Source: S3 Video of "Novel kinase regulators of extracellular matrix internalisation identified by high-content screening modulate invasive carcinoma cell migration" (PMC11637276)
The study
The authors study how cancer cells handle the extracellular matrix around them, which signalling proteins control this, and whether it has any bearing on cell movement. They use cultured breast, ovarian and pancreatic cancer cells on several kinds of labelled matrix.

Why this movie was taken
It is a live view of MDA-MB-231 human triple-negative breast cancer cells, with no drug or knockdown mentioned, on cell-derived matrix: the matrix left behind by cultured human fibroblasts after those cells are removed. The matrix was labelled with pHrodo (red), a pH-sensitive dye whose fluorescence increases in acidic surroundings such as endosomes and lysosomes. The grey image appears to be transmitted light (not stated). Cells were on the matrix for 6 h before filming. Single panel, 10x objective, widefield microscope, 42 frames; the printed clock runs from 0 to 410 min, so about 10 min per frame (the caption says 6 h of imaging). Scale bar 20 µm.

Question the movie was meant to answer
Where is red signal seen relative to the cells, does it change over time, and what do the cells' shape and position do meanwhile?

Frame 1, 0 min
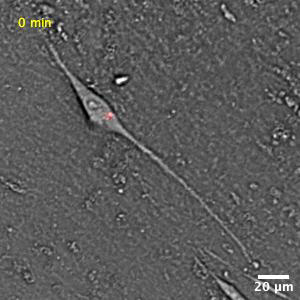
This MDA-MB-231 breast cancer cell is on a fibroblast-made matrix, typically a mesh rich in fibronectin and collagens, which it can grip through integrins, pull on and remodel. In other work, invasive breast cancer cells take matrix up largely by macropinocytosis and pass it to lysosomes for breakdown (PMC10791009). Because pHrodo on the matrix brightens at low pH, matrix outside the cell should stay dim while swallowed matrix lights up. The movie therefore tests where matrix becomes acidified, whether that signal builds, and how the cell moves meanwhile.

After 6 h on the matrix, the cell has already internalised some of it: a small cluster of pHrodo puncta lies in the cell body beside the nucleus, which is recognisable by its nucleolus, while the surrounding matrix shows no displayed signal, although a display cut-off could hide faint matrix. This fits late endosomes or lysosomes gathered near the nucleus, though no organelle marker confirms it. The cell is a stretched spindle, with a short process at one end and a very thin one of about 120 µm at the other, probably aligned along matrix fibres. The long process could be a trailing tail or an exploratory extension; one time point cannot tell which. The puncta lie on the long process's side of the nucleus.

Two neighbours lie near its tip: part of a second cell, and a slender, pHrodo-negative extension running past that cell and out of the field.

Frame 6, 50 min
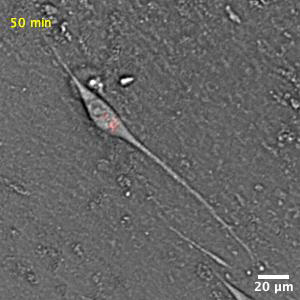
The cell is redistributing the matrix it has internalised, and the acidified pool then begins to grow. The compact pHrodo cluster loosens into separate, dimmer puncta by 20 to 30 min, some against the nucleus, with no gain in summed signal. By 40 to 50 min most of the signal regroups nearer the base of the long process. Motor-driven traffic of late endosomes and lysosomes along microtubules could do this within minutes. Summed signal is about one and a half times its starting level by 50 min although individual puncta are no brighter, so spreading alone does not explain it; new uptake or further acidification probably contributes. Matrix outside the cell remains dim.

The nucleus moves only about 3 µm relative to the substrate, so uptaken matrix is being handled with little net migration. The short process thins while cytoplasm fills the base of the long one, an early hint of polarisation toward that side.

The slender neighbour glides roughly parallel to this cell without puncta. Its front advances about 25 µm, and between 30 and 40 min its rear abruptly jumps forward by at least 20 µm into a blunt bulb, which looks like adhesion release under tension. With no visible nucleus, it could be a cell fragment.

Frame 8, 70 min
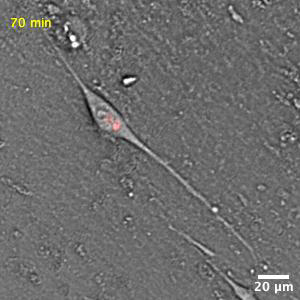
The cell is packing its internalised matrix more tightly while the acidified pool keeps growing. The pHrodo puncta at the base of the long process draw together into a compact, brighter spot by 70 min, while a dimmer group stays by the nucleus. Clustering or fusion of late endosomes and lysosomes could concentrate the dye, but summed signal also rises by about a third in 20 min, so further acidification or new uptake probably adds to it; packing could also lift faint signal above the display's cut-off. Matrix outside stays dim.

The cell body shifts slightly toward the long process: its opposite end narrows and draws in by roughly 5 µm, leaving a longer, thinner process behind. The nucleus follows by only a few micrometres and the puncta hardly move, so this is mainly reshaping, supporting the earlier hint of polarity.

The slender neighbour shortens: between 60 and 70 min its thick rear moves forward by a further 8 µm or so while its front hardly advances. The second cell's thin process approaches that rear end, but the two remain separate.

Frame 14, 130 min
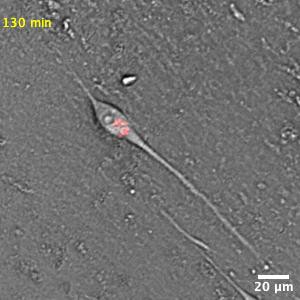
The cell has begun to move as a whole toward its long process, carrying its internalised matrix with it. The nucleus and pHrodo puncta each advance about 5 µm, while the opposite end of the body draws in by about 10 µm, leaving a fainter, thinner process that now looks like a tail. The long process thickens but its tip hardly advances, so cytoplasm is probably being pulled into an already anchored leading extension by actomyosin contraction.

The acidified pool grows: the compact spot and the dimmer perinuclear group become two bright, neighbouring clusters, and summed signal climbs steadily to about one and a half times its 70 min level. Continued uptake or further acidification would explain this better than regrouping alone, although a focus change could contribute. Matrix outside stays dim.

The second cell also shows pHrodo puncta when its body enters view around 80 min, before it backs away. Its thin process now lies alongside the rear of the slender neighbour, nearly end to end with it. Because the two were separate earlier, contact is likelier than one continuous process, though a fine link cannot be excluded.

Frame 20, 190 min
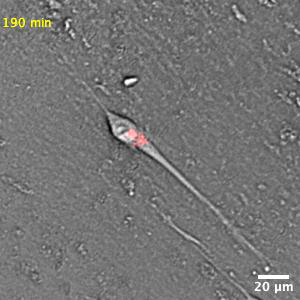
The cell now migrates steadily toward its long process, and its internalised matrix travels with it. The nucleus advances about 10 µm in the hour, roughly twice the previous interval's distance, and the rear edge of the body keeps pace, so the body translocates rather than merely contracting. The former short process trails as an ever thinner, fainter tail, which fits gradual release of rear adhesions under actomyosin tension. The tip of the long process gains at most a few micrometres, so cytoplasm still appears to flow into an existing, anchored extension.

The two pHrodo clusters line up along the direction of travel ahead of the nucleus, then sit closer together by 190 min. They probably occupy the centrosomal region, where late endosomes and lysosomes often gather, but no marker shows this. Summed signal rises by about a third while the cell moves, so uptake or acidification probably continues alongside packing; a focus change could contribute. Neither the matrix outside nor the vacated track lights up.

The second cell's body leaves view, while its process stays nearly end to end with the slender neighbour, which is kinked near the meeting point and still without puncta.

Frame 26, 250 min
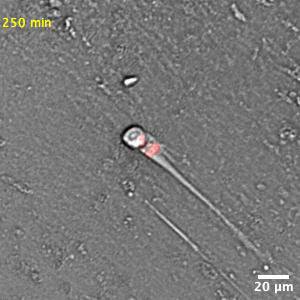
The cell lets go of its rear. Its trailing tail is still attached at 200 min but largely gone by 210 min, and the pointed rear of the body snaps forward by about 8 µm into a rounded, bright bulge around the nucleus. This loss within about 10 min fits adhesion failure or release under actomyosin tension, in contrast to the earlier slow thinning. The nucleus advances about 8 µm over the hour, mostly between 200 and 230 min, then slows. The visible nucleolus and retained long process argue against mitotic rounding. The tip of that process barely moves, so it still looks like an anchored leading extension.

Internalised matrix travels forward but is partitioned: one pHrodo cluster stays against the nucleus, while the other forms a band ahead of a narrowing between the bulge and the process base, and moves slightly further forward. Total signal shows no convincing gain, so redistribution dominates, although the bright bulge could mask some of the rear cluster. The vacated track stays dim.

The slender neighbour straightens into line with the second cell's process by about 210 min, probably under renewed tension, and remains without puncta.

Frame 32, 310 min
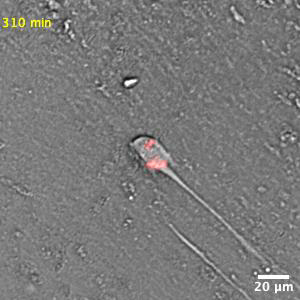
The cell rebuilds a spread body after losing its rear attachment, and its acidified pool grows again. The rounded bulge shrinks gradually while a broad, granular body fills out between it and the process base, erasing the narrowing by 310 min. Relaxing rear contraction and new adhesions could both contribute, in contrast to the abrupt earlier release. The rear edge advances only about 8 µm and the long process's tip gains little while its base thins, so this is mostly respreading with slow translocation.

The internalised matrix separates further. The leading pHrodo cluster moves about 10 µm to the process base and broadens, while the other stays in the former bulge and ends up near the rear. The nucleus may have passed forward between them, but its outline is no longer clear. Summed signal is level until 290 min, then rises by about a third by 310 min. The front cluster alone gains roughly a quarter, so spreading does not account for it; uptake, acidification or flattening into focus could. Part of the rear cluster's gain may be unmasking as the bright bulge thins. Matrix outside remains dim.

The slender neighbour, now one line with the second cell's process, withdraws its end by about 20 µm, still without puncta.

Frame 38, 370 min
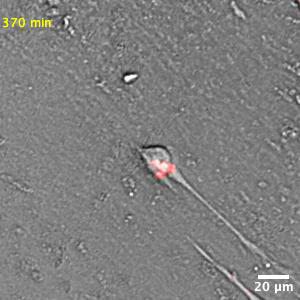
The cell regathers its acidified matrix on the leading side. The rear pHrodo cluster, left behind at 310 min, travels forward through the middle of the body, with a fainter group along one flank, and joins the front cluster between 330 and 350 min. It covers roughly 15 µm while the front cluster advances about half that, so it moves through the cytoplasm rather than just riding with the cell. Microtubule-based transport could do this, helped by the rear contracting. A rounded, nucleus-like area now lies behind the puncta, so the cargo probably passed the nucleus. The merged mass is brighter, but summed signal is level, so packing explains that without new uptake. Matrix outside stays dim; new signal at the far edge of the field from 330 min is probably another cell entering.

The rear edge advances about 10 µm, shortening and rounding the body; fine strands behind it may be retraction fibres or tensed matrix. A second, short process of about 10 µm emerges beside the long one by 350 min, probably probing for new adhesion.

The neighbouring process withdraws by another 15 to 20 µm, thickens and from 360 min carries faint pHrodo spots, the first clear acidified cargo in this stretch.

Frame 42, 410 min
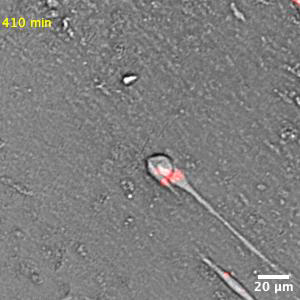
The cell pulls in the last of its rear while keeping its acidified matrix on the leading side, and its long process now extends. The rear of the body advances about 7 µm relative to the matrix, and its pointed corner holds until 400 min, then rounds up by 410 min. This looks like a smaller version of the earlier tail release, probably a remaining adhesion giving way under actomyosin tension. The long process firms up and its visible end reaches roughly 10 µm farther by 400 min, so the leading tip is no longer simply stationary, although some of this could be a faint extension becoming thicker. The short second process neither grows nor widens, so its probing has not produced a new front.

The pHrodo mass advances with the body and loosens into a part against the nucleus, one entering the long process's base and one near the short process. Its total signal fluctuates without a clear rise, so redistribution again suffices.

The neighbouring process withdraws its tip by another 15 µm or so while a broad part, probably the second cell's body, fills in behind. Its pHrodo spot brightens and moves about 9 µm toward that tip, possibly with the body as well as by transport. Throughout, the signal stays cell-associated and the vacated track dim, which fits acidification after uptake, though the movie does not show matrix being degraded.

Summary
This MDA-MB-231 cell takes matrix into acidic compartments, carries it along and crawls by hauling its body into a long, pre-existing process. By 0 min, after 6 h on the matrix, a small pHrodo cluster already lies beside the nucleus, on the side of that process. The puncta scatter and regroup by 50–70 min, and the acidified pool grows from about 40 min to 190 min. Steady translocation begins around 130 min. The rear tail thins, then is lost between 200 and 210 min, and the rear rounds up, probably through actomyosin-driven adhesion release. Signal then stays level until 290 min and rises again by 310 min as the body respreads, with cargo split between its two ends. The cargo regathers on the leading side by 350 min. A smaller rear release follows by 410 min. The body advances about 50 µm overall, while the visible process tip gains perhaps 15–20 µm, largely late, so the process shortens. Motor-driven endosome traffic probably repositions the cargo.

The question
The pHrodo signal is cell-associated: in the main cell it lies beside the nucleus and toward the leading process, while matrix outside and the vacated track stay dim (0, 190, 410 min), though a display cut-off could hide faint matrix. Displayed signal increases roughly six-fold: it more than triples from 0 to 130 min, gains another third by 190 min, pauses, gains about a third more between 290 and 310 min, then shows no clear trend. It repeatedly splits and regroups (310, 410 min). Meanwhile the cell changes from a long spindle to a compact body behind its process. The movie answers location, behaviour and overall increase clearly; the cause of the increase remains open, because focus, display limits and acidification cannot be separated from uptake. It shows neither degradation nor, without a perturbation, whether uptake affects movement.

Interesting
First, cargo mostly stays on the leading side of the nucleus and returns there after the 310 min split. It may follow the centrosome, or might supply recycled integrins to the front. The position is fairly certain, the function speculative. Centrosome, LAMP1 and integrin markers with brief nocodazole treatment would test this.

Second, the body advances far more than the process tip, with abrupt rear release. The process may act as an anchored tow-line, at least until its visible end extends after 370 min. I am moderately confident. Laser-cutting the process, imaging paxillin or inhibiting myosin II would test it.

Third, pHrodo gain comes in phases: it continues during early migration, pauses from about 210 to 290 min while the rear is rounded, and resumes as the body respreads. Uptake might depend on spread contact with matrix, but rounding could also lift cargo out of focus or mask it in the bright bulge. Confidence is low from one cell. Integrated z-stack intensity across many cells, a second pH-insensitive matrix label, and protease or uptake inhibitors would distinguish these.

